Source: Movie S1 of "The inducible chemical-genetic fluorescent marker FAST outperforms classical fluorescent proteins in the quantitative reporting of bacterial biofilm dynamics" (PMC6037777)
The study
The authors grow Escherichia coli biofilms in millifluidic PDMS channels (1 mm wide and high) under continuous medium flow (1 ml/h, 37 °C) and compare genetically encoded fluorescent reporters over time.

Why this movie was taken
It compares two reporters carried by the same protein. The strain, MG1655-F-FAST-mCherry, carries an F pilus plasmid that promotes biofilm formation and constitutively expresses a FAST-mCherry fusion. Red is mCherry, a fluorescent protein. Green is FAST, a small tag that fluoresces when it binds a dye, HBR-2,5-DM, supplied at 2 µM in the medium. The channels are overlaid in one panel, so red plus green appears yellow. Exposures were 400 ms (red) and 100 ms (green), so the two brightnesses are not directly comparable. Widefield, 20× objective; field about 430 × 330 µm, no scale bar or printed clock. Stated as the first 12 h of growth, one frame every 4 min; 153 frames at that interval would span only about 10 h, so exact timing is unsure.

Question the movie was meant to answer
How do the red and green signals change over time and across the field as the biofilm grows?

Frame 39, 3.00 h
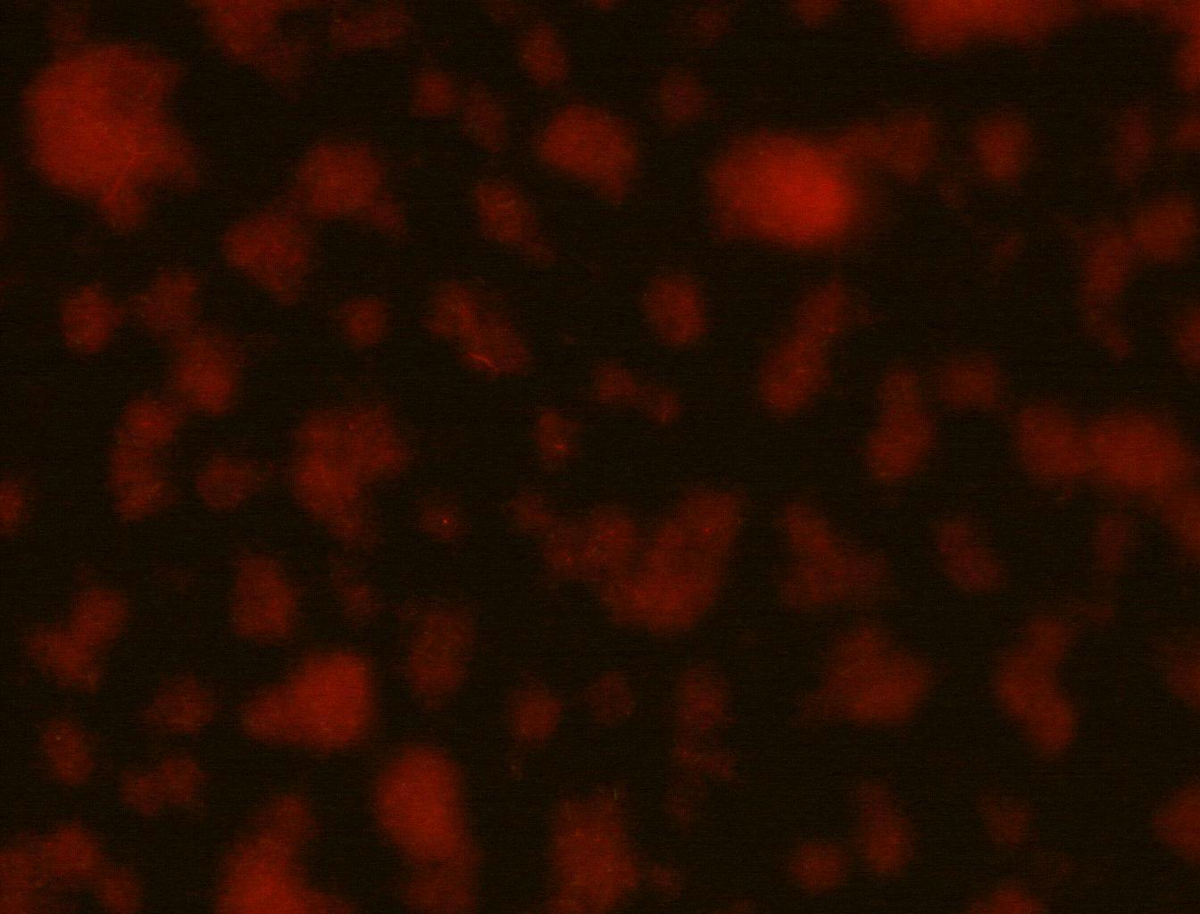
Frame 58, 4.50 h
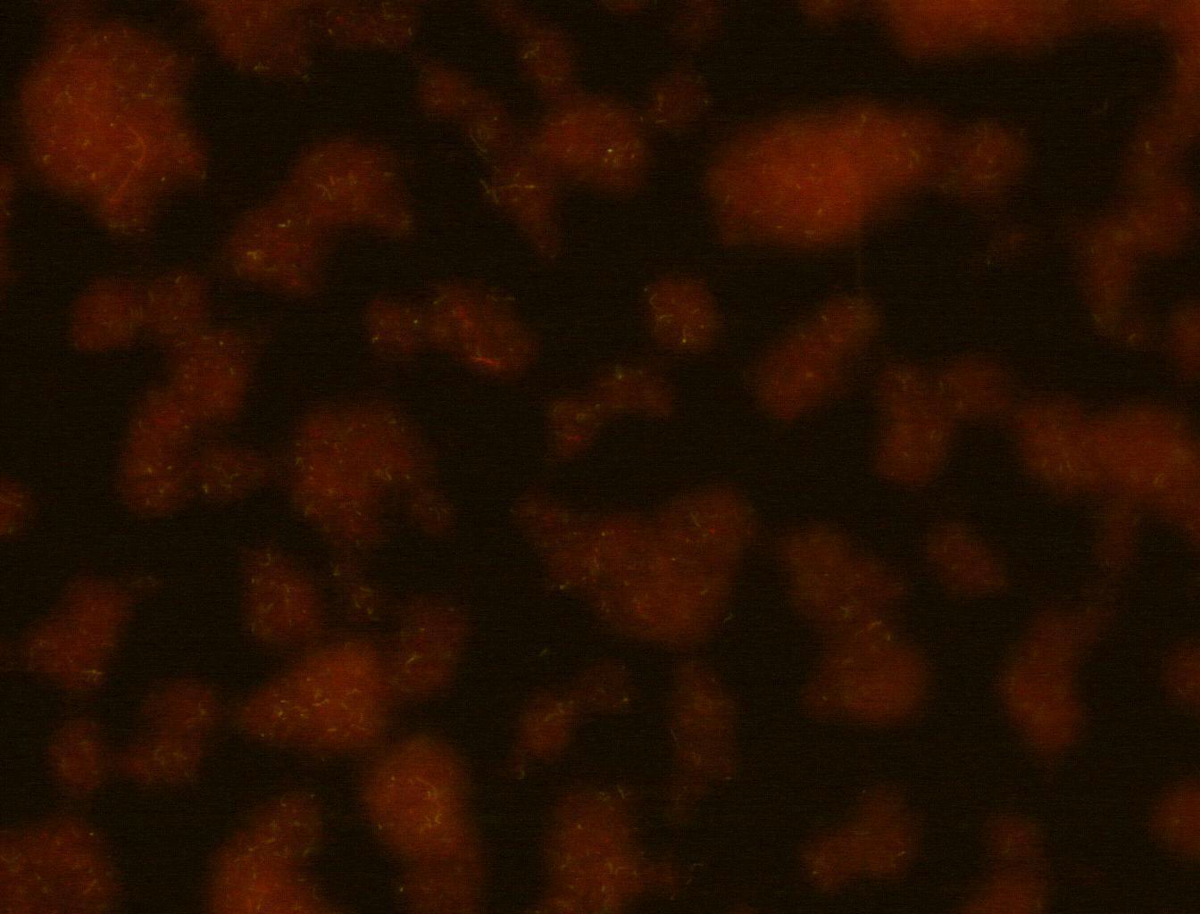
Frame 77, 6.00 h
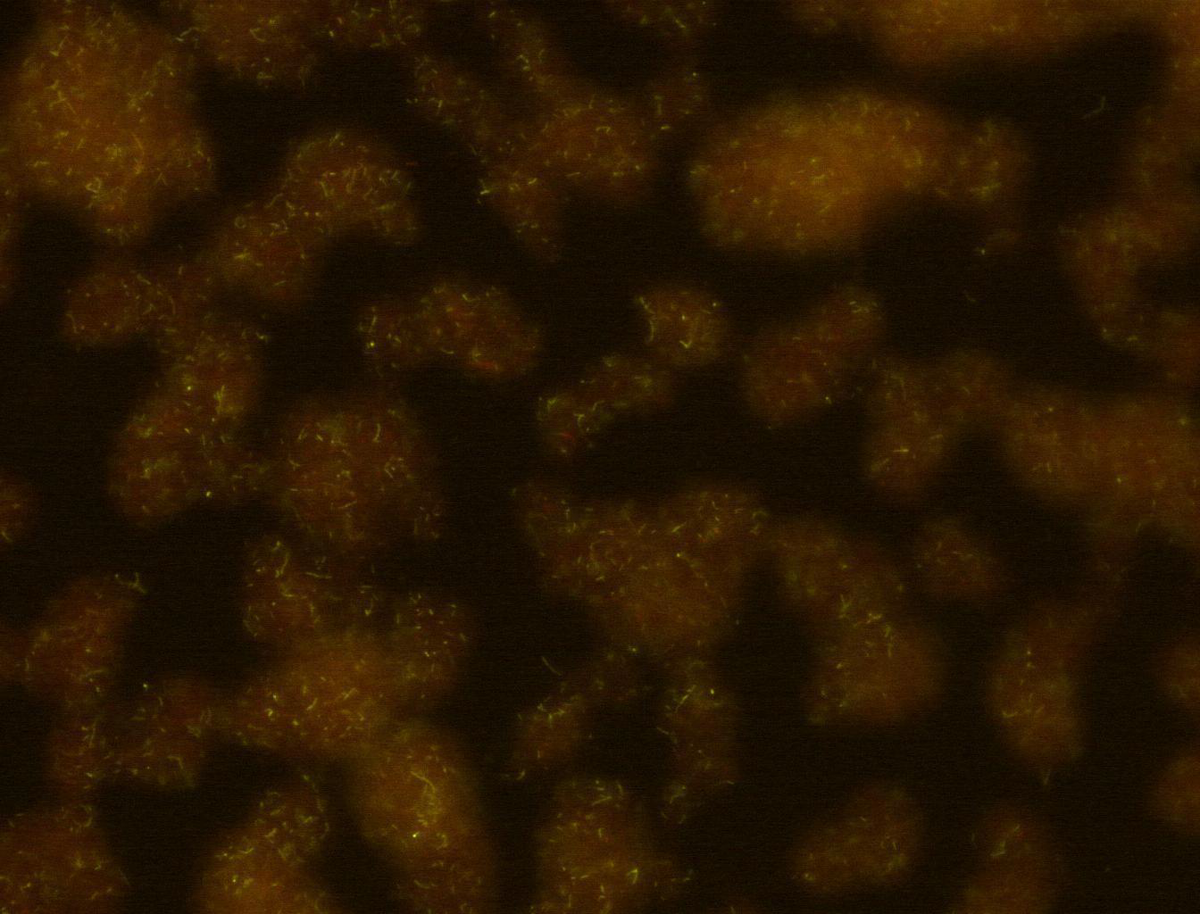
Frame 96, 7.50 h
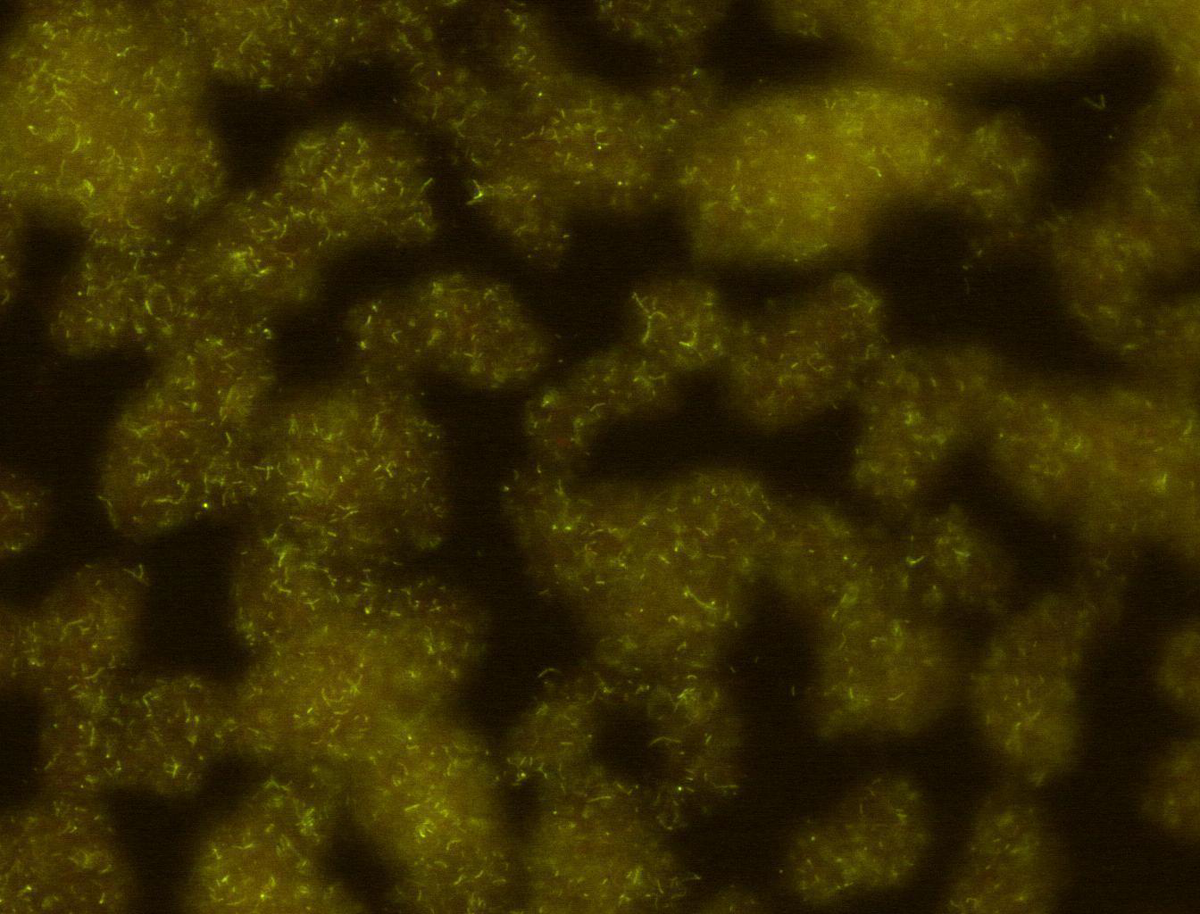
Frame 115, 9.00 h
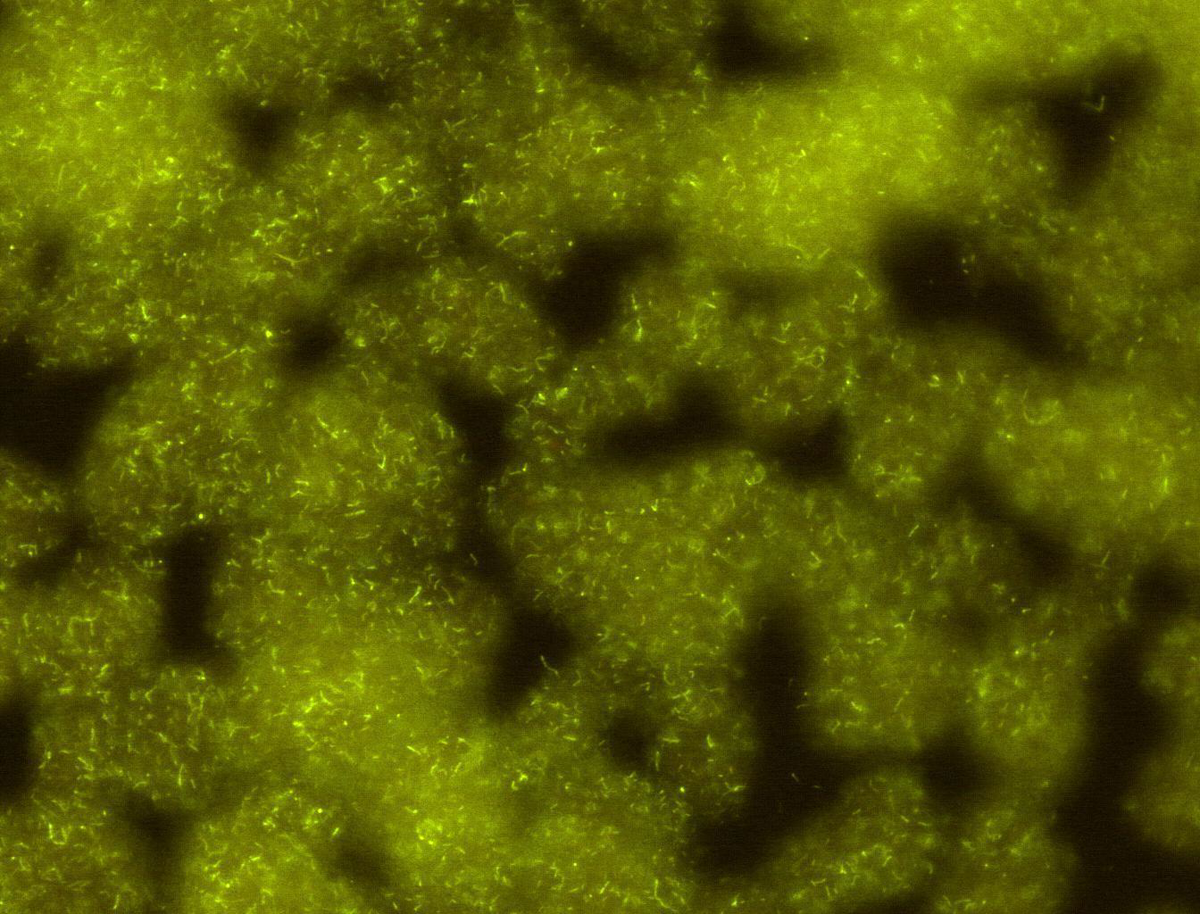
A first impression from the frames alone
FAST rises on an accelerating, exponential-like curve, not the saturating curve expected for dye loading. Seen in frames and in the earlier measurements: FAST is almost invisible until about 3 h, then doubles about every 50 min up to 6 h and about every 70 min near 9 h, much faster than covered area between 3.5 and 6 h. Inference: dye filling a reservoir (tubing, PDMS or cytoplasm) should rise fast and level off. A convex rise suggests something multiplying, such as stacked biomass, or a feedback on dye retention. One untested idea: E. coli efflux pumps are known to expel many small hydrophobic molecules using cellular energy. As growing biomass changes oxygen, energy state or permeability, dye retention could climb, so that FAST partly reports physiology as well as protein. If FAST simply followed thickness, thick clusters should have become visible clearly before small ones, yet onset was nearly simultaneous.

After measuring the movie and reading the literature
FAST outpaces biomass, but loading isn't excluded
In this one movie the green FAST signal rises on an accelerating curve, faster than the biofilm appears to spread, but growing biomass times a gradually rising brightness per cell would give the same shape, so the curve does not rule out slow dye loading.

What could not be tested comes first: this movie has no dye measurement, no independent biomass measure, no mutant and no repeat. The cause is open.

The accelerating FAST curve is real in this one field. Green is almost flat to about 2.3 h, then rises some fifty-fold by 10 h, before clipping matters. It is not exponential: its rate falls steadily from about 1.1 to 0.5 per hour, and the early values depend on baseline. It outruns covered area, which merely doubles between 2.4 and 6.2 h, and the early red growth rate of 0.30-0.38 per hour.

One premise was wrong. Among 109 clusters, thick ones become visible about an hour before thin ones. Dividing green by bleed-corrected red removes most of that difference: the dim, middle and bright thirds, 36 clusters each, agree within about 20% from 3.3 h. The bright third still leads slightly from about 4 h, which a local density effect could explain. To first order, green is local red times a factor nearly shared across the field.

That undercuts the argument that convexity speaks against loading. Growing biomass times a slowly rising factor is convex. Yet loading is not shown either. Growth-corrected green has not plateaued by 10 h; it rises 14-fold or 3-fold from 3 h depending on baseline, and no loading time could be fitted. Among 500 tracked spots the median flattens after about 8 h, but the brightest tenth and the control tracks keep rising, so I do not rely on it. A fast fill within an hour or two that then stops is not what is seen.

The suspicion that FAST reports something besides biomass is supported only if growth stayed near 0.4 per hour. Candidates are gradual dye arrival through PDMS and tubing (other dyes), oxygen-linked dye retention (respiration affects efflux), quenching by the fused mCherry, or more protein per cell. Onset near the mCherry stall, and no lag with another dye and unfused FAST in Fig. 6, count against simple loading.

A caution: over 7.9-10.3 h red gains about 0.68 of green across tiles, though less constantly before, and the filters overlap FAST's spectrum. Late red is probably bleed-through.

The paper already plots this curve (Fig. 7A) and calls it exponential. What it does not remark is that the plotted rise, about 0.73 per hour by eye, is nearly twice the 0.39 per hour it reports for the other strain. My searches found no paper testing this. Pre-equilibrated dye, lysates with excess dye, and simultaneous optical density would decide.

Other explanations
1) Constant FAST per biomass, faster growth (authors' reading of FAST): about 15%. For: late green rate approaches 0.4-0.5/h. Against: 3-9 h rates exceed the early red rate on the same clock (0.38/h over 0-0.95 h, or 0.30/h with a fitted offset) and the paper's 0.39/h. The movie has no independent biomass measure, so this is not excluded.
2) Oxygen-linked brightness change: about 25%. 2a) Less efflux or more permeability. For: timing; E. coli colony-biofilm cells take up more ethidium, and loss of cytochrome bd impairs efflux; thick clusters lead slightly. Against: that lead is only 5-20%; no efflux data for this dye. 2b) Mature mCherry quenching its fused FAST, relieved when mCherry stops maturing. For: timing; unfused FAST in Fig. 6 lacks the lag, though with another dye. Against: hand arithmetic gives about 10- and 4-fold for 3-6 and 6-9 h, below 19 and 7, and needs near-complete quenching. Untested.
3) More FAST protein per cell: about 15%. Fits a common factor; no immunoblot.
4) Focus, baseline or display artefact: about 10%. Red fine-scale contrast falls from 0.150 to 0.069 by 3.8 h and rises to 0.097 by 7.1 h, so focus or layer in view may change; a widefield mean is less affected.
Cell-scale evidence is mixed. Median of 500 tracked spots rises from 1.75 (3.4 h) to 9.6 (5.3 h) and flattens at 16-17 after 7.7 h, but the 90th percentile still climbs (32.8 to 42.7) and random-start control tracks keep rising (9.4 to 14.5). Flattening may be selection or crowding.
Side result: over 7.9-10.3 h, red gains a median 0.680 of green across up to 192 tiles (SD 0.035). Earlier it is not constant: field value 0.23 at 3.6-4.5 h, 0.49-0.61 at 4.3-6.4 h; tile SD 0.47 at 4.4-6.0 h. Filter overlap makes bleed-through likely; co-production of both halves is not excluded.

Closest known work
Nearest: PMC6037777 (source, opened): same curve, read as biomass. What is left as new is only that the curve outruns growth rates given in the same paper, by a factor roughly shared by all clusters; the cause is untested.
PMC9307998 (opened by keyword): same lab, FAST-mCherry E. coli, FAST used as biomass; its mCherry filter set (562/40, 641/75) differs and would reduce bleed-through. No dye-loading discussion in passages seen.
PMC8342524 (opened by keyword): FAST/GFP divergence as an oxygen sign in another species; no FAST-per-biomass test seen.
PMC10623331 (opened by keyword): FAST in P. aeruginosa; efflux and permeability raised for bilirubin and UnaG, not FAST.
PMC10132111 (opened by keyword): in an archaeon FAST is linear with cell number, and with HBR-3,5-DOM plateaus above about 2.5 uM; different dye and organism.
PMC7519654 (opened by keyword): permeant HBR dye labels cytoplasmic FAST in E. coli; no efflux kinetics seen.
PMC8052454 (opened by keyword): respiration, efflux and ethidium in E. coli biofilms; plausibility of rival 2a only.
PMC9148048 (opened by keyword): PDMS uptake of other hydrophobic dyes.
PMC3075257, PMC8131027 (abstracts only): E. coli dye transport and efflux, not FAST dyes.

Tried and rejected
Pure exponential for green: rejected. Exponential for the green/red spatial slope: R2 0.915 against 0.998 for two-stage saturating or logistic; not used as proof of dye saturation, since red probably contains bleed-through that forces the ratio to level. Exponential times first-order loading for green: rms 0.051, but loading time at its 50 h bound, so no time constant. Red-threshold area stalls at 2-4 h because red dims; replaced by half-maximum area. Two-component tile regression of red was confounded by thickness and dropped. Spot flattening as evidence of per-cell saturation: withdrawn as support, because the 90th percentile and the random-start control do not flatten. Simple quenching-relief arithmetic: too weak alone (hand calculation).

